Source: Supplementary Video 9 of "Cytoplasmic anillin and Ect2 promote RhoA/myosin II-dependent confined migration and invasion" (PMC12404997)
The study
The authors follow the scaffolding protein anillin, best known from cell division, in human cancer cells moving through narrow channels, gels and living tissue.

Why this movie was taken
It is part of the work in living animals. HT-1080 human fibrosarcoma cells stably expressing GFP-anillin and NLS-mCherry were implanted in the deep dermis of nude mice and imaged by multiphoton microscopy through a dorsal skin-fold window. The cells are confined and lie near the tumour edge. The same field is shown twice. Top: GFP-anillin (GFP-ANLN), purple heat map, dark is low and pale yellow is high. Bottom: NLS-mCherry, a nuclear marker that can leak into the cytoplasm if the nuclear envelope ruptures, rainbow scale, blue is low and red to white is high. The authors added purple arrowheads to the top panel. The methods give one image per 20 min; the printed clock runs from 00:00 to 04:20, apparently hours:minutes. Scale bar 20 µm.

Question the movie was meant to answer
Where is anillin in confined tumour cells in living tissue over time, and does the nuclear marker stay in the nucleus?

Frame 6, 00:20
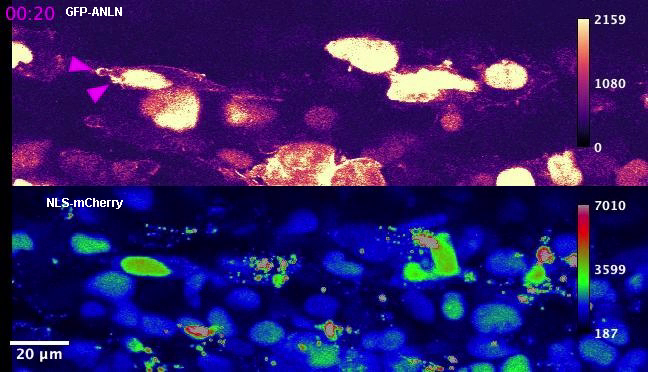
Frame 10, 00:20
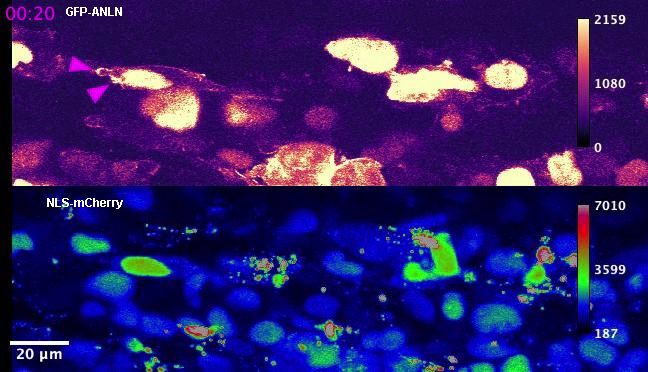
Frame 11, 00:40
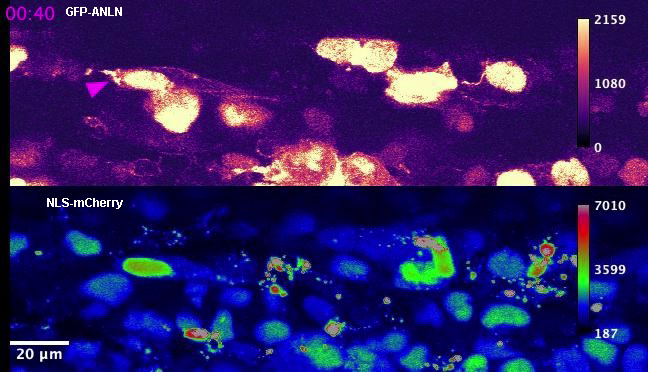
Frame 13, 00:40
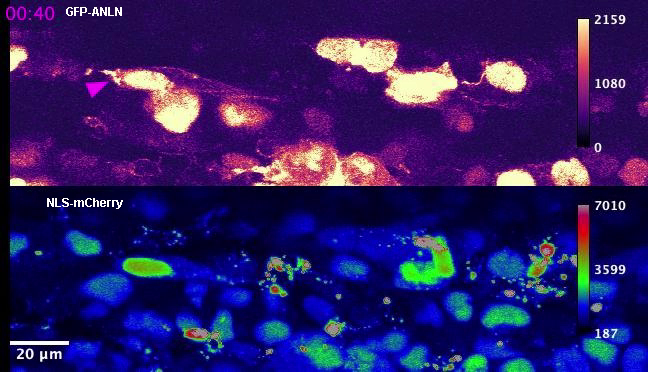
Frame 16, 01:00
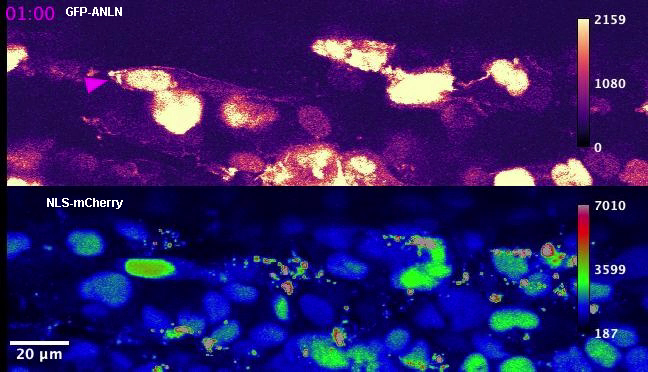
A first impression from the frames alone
A small anillin ring appears to shrink in place to a bright spot, then fade. Seen: a loop of GFP-anillin several micrometres across is present at 00:20-00:40, looks like a small closed ring at 01:20 and a smaller one at 01:40, becomes a compact bright spot at 02:00-02:20, and is a dim spot by 02:40-03:00. It stays at nearly the same place and has no bright NLS-mCherry match. At 01:00 it looks more like separate spots, so continuity is imperfect. Inference: it could be a constricting cortical neck, a bleb or cell fragment being pinched off, a contracting process tip seen in cross-section, or a midbody remnant. Ring-to-spot behaviour with brightening is what a closing anillin ring would look like, but no dividing cell was seen.

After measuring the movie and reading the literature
An anillin loop at a cell tip compacts
In one place in one tumour movie, a small anillin-lined loop at the tip of a cancer cell gave way within about 80 minutes to a bright dot that then dimmed, but a cell tip moving through the focus could produce the same pictures, so a closing ring is not shown.

The decisive test cannot be run: without the z-stack, a shrinking structure cannot be told from one moving through focus, and a simulation shows that motion could suffice. What follows concerns one event in one cell; 0 of 3 other in vivo movies repeat it.

Below the cell marked by the authors lies a large faint cell. At its left pole a loop of GFP-anillin appears between 00:00 and 00:20. From 00:40 to 01:20 it spans about 5-6 by 6-7 µm, including part of a forked stem to the cell. It is smaller at 01:40, a 2.4 µm dot at 02:00 and still compact at 02:20, broader and dim at 02:40-03:00, and gone from the site by 03:20. So the observation is real but narrower than stated: at 01:00 it is in pieces, most change falls in one 20-minute gap, and the end is not a plain fade.

Peak brightness doubles (847 to 1645), but summed GFP goes from 58-74 thousand to about 45 thousand, a lower limit because of display saturation. There is no measured gain of anillin.

Could focus explain it? Planes were 5 µm apart and projected. A uniform hollow sphere or uniform cone moved in z does not brighten enough. A tapered process with a tip two to four times richer does: peak up 1.6-2.9-fold, total down to 0.4-0.7, area down to about 21-25 px in one plane, against 1.94-fold, at least 0.74 and 21 px observed. Against this, the surroundings show no unusual change at that step. Local nuclear signal falls from 02:40, when the dot has become dim and broad, so the late phase is open to focus change.

Either way, the stem and the pole position point to an anillin-rich cell tip or bleb. I slightly favour shrinkage or withdrawal (45%) over axial motion (38%). Measurements against retraction include the lifetime, since typical blebs retract in 1-2 minutes, and Video 10, where an anillin-rimmed bleb separating from a cell shrinks while dimming. Severing is not shown, because signal between dot and cell stays above background until 02:40. A closing ring is weakly supported, and a midbody remnant fits the dot only.

The paper reports anillin-rich cell poles; in the in vivo figures and passages examined this loop is not described. With released blebs already known, what remains new is one unrepeated, ambiguous case.

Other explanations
(a) A tapered, tip-enriched process (or vesicle) moving axially: ~38%, raised after a check. For: 5 µm z-steps with maximum projection. Simulated cones: with a 4x brighter tip in one plane, peak rises to 1.8-2.9x, total falls to 0.71, area falls 116 to 21-37 px; with a 2x tip, peak 1.56x, total 0.44, area 25; in a three-plane projection, about 1 µm of shift gives peak 1.35-1.6x with area 177 to 109 or 97 to 21. Observed: 1.94x, at least 0.74, 69 to 21. It also explains the sudden onset and the re-broadening at 160-180 min. NLS loss in the field and surroundings from 160 min (local median 832, 724, 671, 563) fits changing focus or bleaching late. Against: needs real tip enrichment and motion of this object without a matching change around it at 100-120 min. A uniform hollow sphere or uniform cone does not brighten, so these simple versions fail. 
(b) Contractile ring or neck closing: ~7%. For: order loop then dot. Against: no dividing pair, no lobes on both sides, stepwise, no anillin gain, broadens again, no repeat. 
(c) Midbody or remnant: ~5%. Released remnants are 0.2-0.6 µm; could be the dot, not the loop. 
(d) Unrelated objects or debris at one place: ~5%; the broken 60-min image leaves it open.

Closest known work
Nearest opened: PMC12404997 (source): same movie; anillin-rich cell poles in vivo and fluctuating ACEs. Left as new: only one unmarked loop-to-dot sequence, of uncertain cause. 
PMC10753850 (opened, passages): blebs, curvature-linked septins and released blebs in cancer; same kind of structure; passages read have no anillin or in vivo collapse. 
PMC4632591 (opened, passages): bleb shrinkage by cortex retraction in 1-2 min; same shape change, far faster, modelled; no anillin in passages returned. 
PMC7994562 (opened, passages): released midbody remnants 200-600 nm; too small for the loop. 
PMC8319318 (abstract only): anillin constricts actin rings in purified systems; lead only. 
PMC4484459 (abstract only): large oncosomes 1-10 µm shed from blebs; size fits, no anillin dynamics.

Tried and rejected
Duplicate frames as evidence: rejected, 14 real time points. Display-scale change: background 340 constant from 0 to 180 min. Uniform hollow sphere or uniform cone moving in z: does not reproduce the brightening. My earlier view that focus motion was unlikely to explain the dot: withdrawn after the tip-enriched cone simulation. Influx of anillin: not supported, total does not rise. Other compact dots in the field: many are transient and on edges of bright cells; none clearly repeated the order. Flicker control at the upper cell tip: unusable, contaminated by an arrowhead. Bleb retraction at normal speed: too fast.

